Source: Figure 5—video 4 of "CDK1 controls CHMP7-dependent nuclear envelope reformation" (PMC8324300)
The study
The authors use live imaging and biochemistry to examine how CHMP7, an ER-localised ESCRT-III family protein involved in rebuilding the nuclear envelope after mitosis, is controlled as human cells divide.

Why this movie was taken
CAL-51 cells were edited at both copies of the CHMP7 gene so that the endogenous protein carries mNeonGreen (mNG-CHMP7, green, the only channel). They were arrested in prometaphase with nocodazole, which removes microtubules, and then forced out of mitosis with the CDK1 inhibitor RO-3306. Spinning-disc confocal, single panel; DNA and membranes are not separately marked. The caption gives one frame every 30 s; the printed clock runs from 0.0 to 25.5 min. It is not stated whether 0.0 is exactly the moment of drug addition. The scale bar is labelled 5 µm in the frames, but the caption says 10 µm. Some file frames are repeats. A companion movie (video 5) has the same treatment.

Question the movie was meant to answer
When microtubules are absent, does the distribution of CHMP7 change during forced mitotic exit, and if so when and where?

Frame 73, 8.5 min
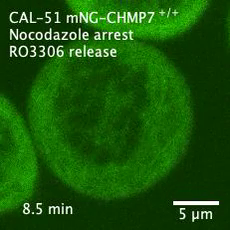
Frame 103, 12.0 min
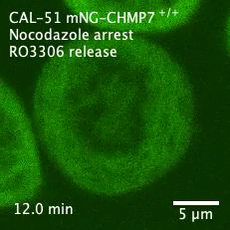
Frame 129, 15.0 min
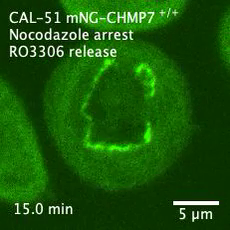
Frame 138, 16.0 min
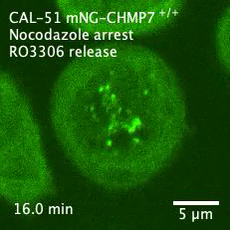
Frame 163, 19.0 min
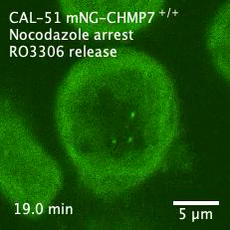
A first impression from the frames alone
CHMP7 lights up straight chords and corners on a boundary that was already polygonal. Frames: at 15.0 min CHMP7 forms nearly straight segments, including a flat lower edge of several µm by the printed bar, sharp corners and one inward notch on the left beside a very dark patch. At 13.5-14.5 min the CHMP7-poor region already has a flat lower edge and corners, so the shape precedes recruitment. Inference: membrane coating lobed chromosomes should look scalloped. Straight chords suggest membrane stretched between protruding chromosomes, or chromosomes pulled into a tense surface. CHMP7 may then assemble on membrane bridging gaps as well as on membrane lying on DNA, which would help explain why the rim breaks and its material lies further in a minute later.

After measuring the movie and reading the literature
CHMP7 rim roughly follows an existing angular outline
In one cell at one time point, the envelope-repair protein CHMP7 briefly lights up an angular line close to an edge that was already there; the movie gives no good evidence that it lies on membrane stretched across gaps, but it cannot show what lies beneath.

Untested first: there is no DNA or membrane label, one plane and 30 s sampling, so neither contact with DNA nor bridging can be shown directly.

When this microtubule-free cell is forced out of mitosis, CHMP7 appears between 14.5 and 15.0 min as a broken, angular outline around a dark zone, presumably chromosomes. I confirm it, in 1 cell at 1 real time point. The paper prints the same polygon, and the line does not simply follow a compression-block boundary. Four of five traced segments are nearly straight. The sister nocodazole cell has three such pieces of four.

The shape was largely there first: the rim's lower edge lies on average within 0.07 um of the earlier edge. But that earlier edge was noisier and less flat, so 'copies exactly' would be too strong.

The bridging idea is not supported, though not excluded. Before recruitment, three of five segments, including both long ones, show no cytoplasm-like strip inside the later rim. The two segments on the right do show one, roughly 0.4 um wide, which uncorrected drift may explain. On the left the surroundings are themselves grey for about 2 um. Two of two indentations are followed rather than spanned: a 0.63 um notch here and a 1.5 um-deep arc in the sister cell. Bow direction does not decide: four of five segments bow outward here, but three of four bow inward in the sister cell. A direct rim-to-dark distance gave a median of 1.4 um, but is unreliable in this mottled interior.

The argument that a flush coating must look scalloped fails in a simple simulation. Membrane on chromosome ends 0.7-1.0 um apart with height jitter up to 0.1 um gives 0.07 um roughness or less after blur; measured 0.046 um. Larger jitter or spacing gives 0.11-0.22 um, so flush contact requires close, even packing. Blur and geometry are assumed.

The ordinary reading remains best, at about 75%: CHMP7 marks the perimeter of a clustered mass, as the authors state, and the mass is angular. Reviews already describe BAF confining membrane to the mass surface and chromosome clustering at mitotic exit. Why the mass is angular is unknown; actomyosin gathering is known from early mitosis only.

Rims also break up in the sister cell and in STLC cells, so snapping bridges are not needed. What stays open is bridging below about 0.5 um, near the 0.43 um rim half-width.

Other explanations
A. Membrane stretched between protruding chromosomes, CHMP7 on the bridges: about 12%. For: near-straight runs in 2 of 2 nocodazole cells, inward bow in 3 of 4 pieces in video 5 (a tethered sheet could do this), a strip about 0.4 um wide inside the rim in 2 of 5 segments, rim flatter than the earlier edge. Against: no such strip in 3 of 5, including the two longest chords; outward bow in 4 of 5 here; 2 of 2 indentations are followed. Bridges below about 0.5 um are untested.
B. Compression or sampling as the main cause: about 5%. Against: curved ridge, published still agrees.
C. Optical-plane effect (flat facet or oblique cut): about 8%; single plane, cannot be tested.
D. An actin shell flattening the mass: compatible with the best reading; it concerns the cause of the outline. Shown for early prometaphase without microtubules, not tested here.
E. 'The rim breaks because bridges snap': no support. Rims also break up in video 5 and in STLC cells; no test links breakage to straight edges.

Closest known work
NEAREST OPENED: PMC8324300 (source; passages and two figures): the same cell and the rim around the chromatin mass. Left as new: only a description of edge straightness in two cells, without mechanism.
PMC7289584 (review, passages opened): BAF restricts membranes to the surface of the chromosome mass, citing Samwer et al. 2017 (PMC5638020, not available). Same: one envelope over a whole mass. Differs: not CHMP7, not edge shape.
PMC8786303 (review, passages opened): chromosomes cluster at mitotic exit, also after CDK inhibition, with Ki-67 collapse. Same: compact mass. Differs: no ESCRT.
PMC6634967 (passages opened): actomyosin gathers chromosomes after envelope breakdown, without microtubules. Differs: early mitosis.
PMC5069351 (passages opened): same mNG-CHMP7 line, recruitment at mitotic exit.
PMC11346515 (passages opened): volume EM of chromosomes; no bridging in passages read.
PMC6286407 (abstract only): membrane deposition and ESCRT-III timing.

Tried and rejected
Rim-to-dark distance per column along the lower edge at 15.0 min: median 1.41, 90th percentile 3.16, maximum 5.22 um. Taken literally this goes against flush contact; it was set aside because the threshold was strict, the interior is mottled and the rim has a half-width of 0.43 um. The 14.5 min profile was used instead, which assumes no movement in 30 s. Polar windows cross gaps and lose angled edges, so they give only a rough comparison. First script failed on a missing library. A search on envelope formation from ER sheets gave nothing nearer.

